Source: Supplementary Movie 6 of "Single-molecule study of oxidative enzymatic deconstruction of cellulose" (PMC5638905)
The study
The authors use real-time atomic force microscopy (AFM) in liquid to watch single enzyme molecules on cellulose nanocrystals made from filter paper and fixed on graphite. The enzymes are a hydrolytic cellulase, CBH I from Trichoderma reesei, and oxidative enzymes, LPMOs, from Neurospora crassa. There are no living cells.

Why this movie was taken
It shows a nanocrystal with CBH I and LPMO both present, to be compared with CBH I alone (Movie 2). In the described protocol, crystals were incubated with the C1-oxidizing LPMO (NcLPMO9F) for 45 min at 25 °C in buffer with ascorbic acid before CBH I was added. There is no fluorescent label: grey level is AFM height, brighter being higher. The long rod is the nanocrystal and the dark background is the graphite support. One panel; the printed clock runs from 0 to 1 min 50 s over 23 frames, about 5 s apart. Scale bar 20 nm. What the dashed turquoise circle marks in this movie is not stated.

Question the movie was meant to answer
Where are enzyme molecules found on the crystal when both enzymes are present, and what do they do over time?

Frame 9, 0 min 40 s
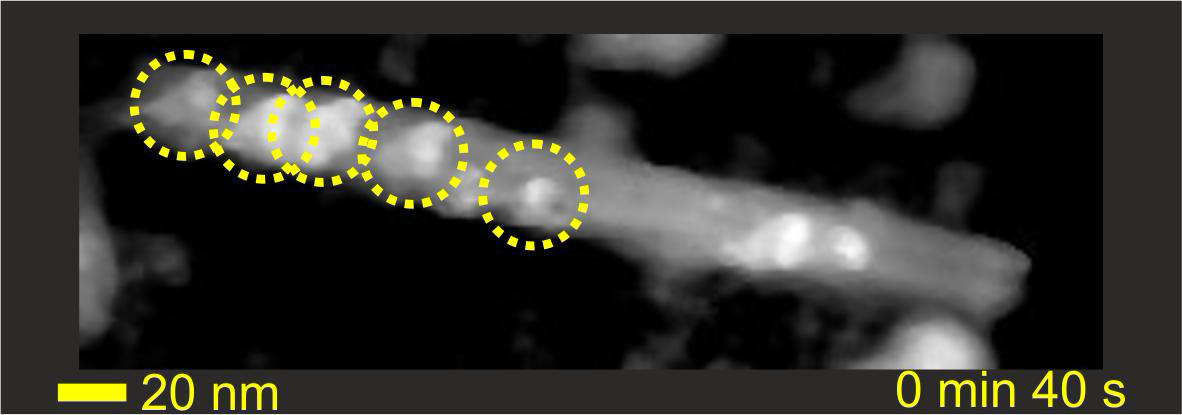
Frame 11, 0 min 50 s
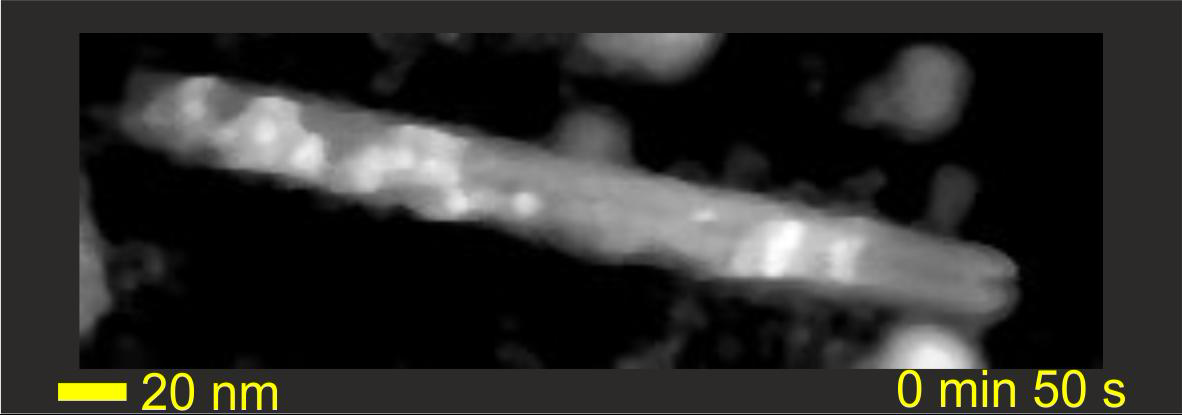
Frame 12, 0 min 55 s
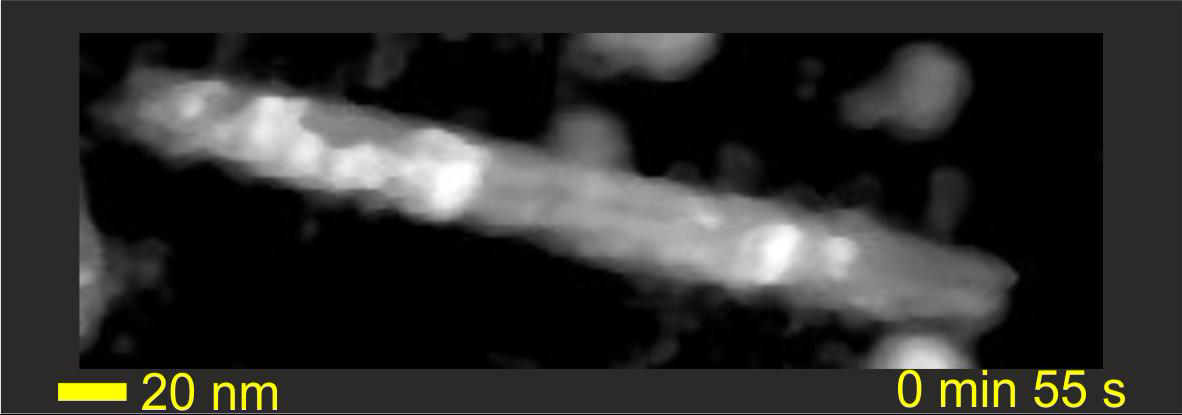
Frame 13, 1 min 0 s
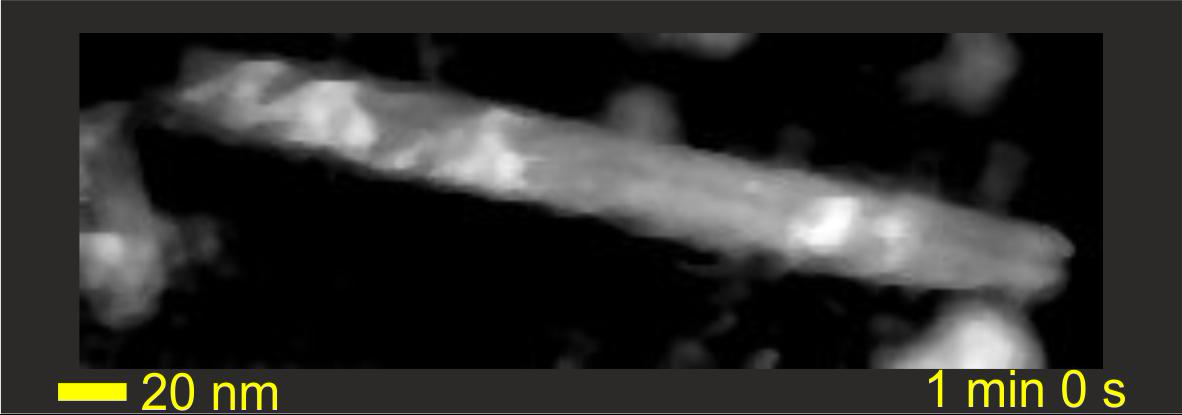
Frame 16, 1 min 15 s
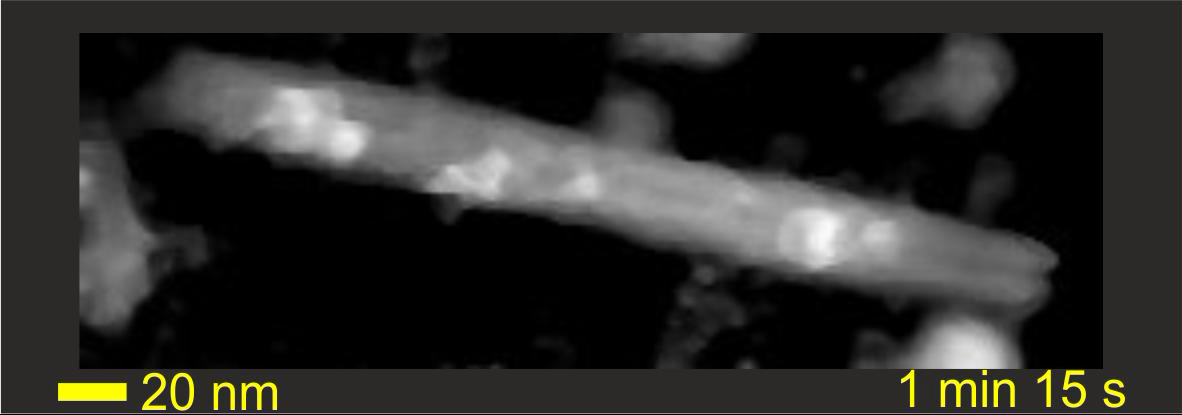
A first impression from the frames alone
A forward outpost appears when the front group shrinks, and vanishes when it recovers; a peeled strand is one possible cause. Seen: a compact body appears about 72-77 nm from the tall body at 40 s as the front group becomes smaller. A curved raised strip about 20 nm long links it to the front at 45 s, the strip becomes beads at 50 s, and at 55 s the outpost is gone while the front is taller. A similar sequence recurs: the front group shrinks to one flank at 1 min 10-15 s, an outpost appears at 1 min 15 s, and at 1 min 20 s it is gone while the front spreads across the crystal. Known: CBH I is expected to move one way along a chain, so going out and back is not a simple processive run. Inference: besides exchange, a loosened cellulose strand anchored at the front and carrying enzyme could extend and fold back. The curved strip fits this, but a line of separate molecules fits too.

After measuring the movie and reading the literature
Enzyme body appears ahead of a cluster
In one movie, a spot about the size of other enzyme bodies appeared twice some 20-30 nm ahead of an enzyme cluster and then disappeared; the authors' own label for the first one is an isolated enzyme from the cluster, and a peeled cellulose strand could not be tested directly but is not needed.

The tests that would settle the cause cannot be run here: no trace/retrace pair, no linear heights, no frames faster than 5 s, no wash-off. What follows is therefore mostly about what is seen.

The crystal carries a crowd of enzyme near its left end. After removing drift and straightening the rod, a compact body 7-8 nm wide is seen ahead of the crowd at 40, 45 and 50 s, and another at 75 s: 2 events, 4 of 23 frames, one crystal. Each is gone in the following frame. The first reader's outpost is real.

It does not extend outward: the first shifts by 1.5 nm in 10 s, and the second lies about 7 nm from the first. The strip at 45 s is real and as wide as an enzyme body, and becomes a separate bead next frame. A row of molecules would look like this. Against that reading, the strip dips to about half the body's grey height, and tip broadening could hide a thinner object.

The trade-off is weak. Both outposts begin as the front shrinks, but only 2 of 9 front losses from 35 s on produce one, and the largest loss does not. Changes oppose in 7 of 9 steps in the frames chosen by the reader and in 1 of 6 afterwards; the correlation falls from -0.88 to 0.01 over the whole movie. A bare stretch and other windows share part of the effect, although a partial correlation of -0.65 remains. The second 'recovery' depends on the threshold. Amounts do not balance, and the altered gamma forbids a strict balance anyway.

A peeled strand is disfavoured, not excluded. Loosened fibrils shown in the paper project from side walls and move between trace and retrace; the first body stays in place.

The authors circled the 40 s body in yellow, described as isolated enzymes originating from clusters. Their text reports dynamic, traffic-jam-like clusters and faster adsorption and desorption. Later work describes jams dissolving enzyme by enzyme and release-and-rebinding jumps. Isolated bodies also come and go in Movies 2 and 5, but no other movie can test the alternation.

Seen: a stationary, body-sized outpost, twice, with a brief bead or strip between it and the cluster in the first event. Inferred: exchange of enzyme by separation or by landing. Untested: which of these, which enzyme, and any causal link to the front. This is ordinary behaviour, already labelled in the source.

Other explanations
(a) Loosened strand carrying enzyme that extends and folds back: about 5%. Its key tests (trace/retrace, true strip height, LPMO alone or washed) could not be run. For: fibrillation in 10-20% of crystals after LPMO; the strip dips to about half the body height. Against: fibrils shown in the paper project from side walls over graphite and move between trace and retrace, while the first body stays within 1.5 nm over 3 frames; strip width equals a body, though tip broadening weakens this; the second body is elsewhere. (b) Tip pushing of loosely bound enzyme: about 10%; streaks at the lower edge of the front in frames 14-16 fit, not tested. (c) Contrast artefact creating the bodies: about 3%; brightness varies and a bare stretch co-varies, but 0.08 against 0.43. (d) Processive run out and back: about 2%; no gliding seen between frames. Separately, whether the apparent alternation is only coincidence is open (about 50%): the anticorrelation is strong in frames chosen for it and absent over the movie.

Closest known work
Nearest: PMC5638905 (source, opened): labels the same 40 s body as an isolated enzyme from a cluster; does not describe its loss, the second event or a trade-off. PMC9442579 (opened, passages): transient endo/exo cellulase clusters, and its account of Cel7A jams dissolving as single enzymes move off; differs in enzymes and no LPMO. PMC8390518 (opened, passages): TrCel7A mostly static, mean 89 s, with jumps over 10 nm read as release and rebinding within 100 nm; similar step, low density. PMC4828794 (opened, passages): microfibrils peeled by jammed CBH I, peaks 11-24 nm high over minutes to hours; differs in scale. PMC5815216 (opened, passages): LPMO splits ribbons; no outpost in the passages read. Left as new: only a possible front/outpost alternation, 2 events, not established.

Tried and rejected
Trade-off as proof of exchange: strong in the chosen frames, absent over the movie, partly shared by other windows. Frames 1-5, where a body at about 110 nm sits ahead of the circled body, as an independent test: Spearman -0.5, p 0.39, n = 5, not informative. Volume balance: about fourfold mismatch and altered gamma. The wide-window peak finder also reports edge peaks in frames with no compact outpost (frame 13: 0.72, frame 4: 0.78, on the flank; frame 23: 0.95, at the window border next to the front), so the narrower window of a check, which was applied to 7 frames only, is used for position. Automatic spots in Movie 2 were too noisy to count.

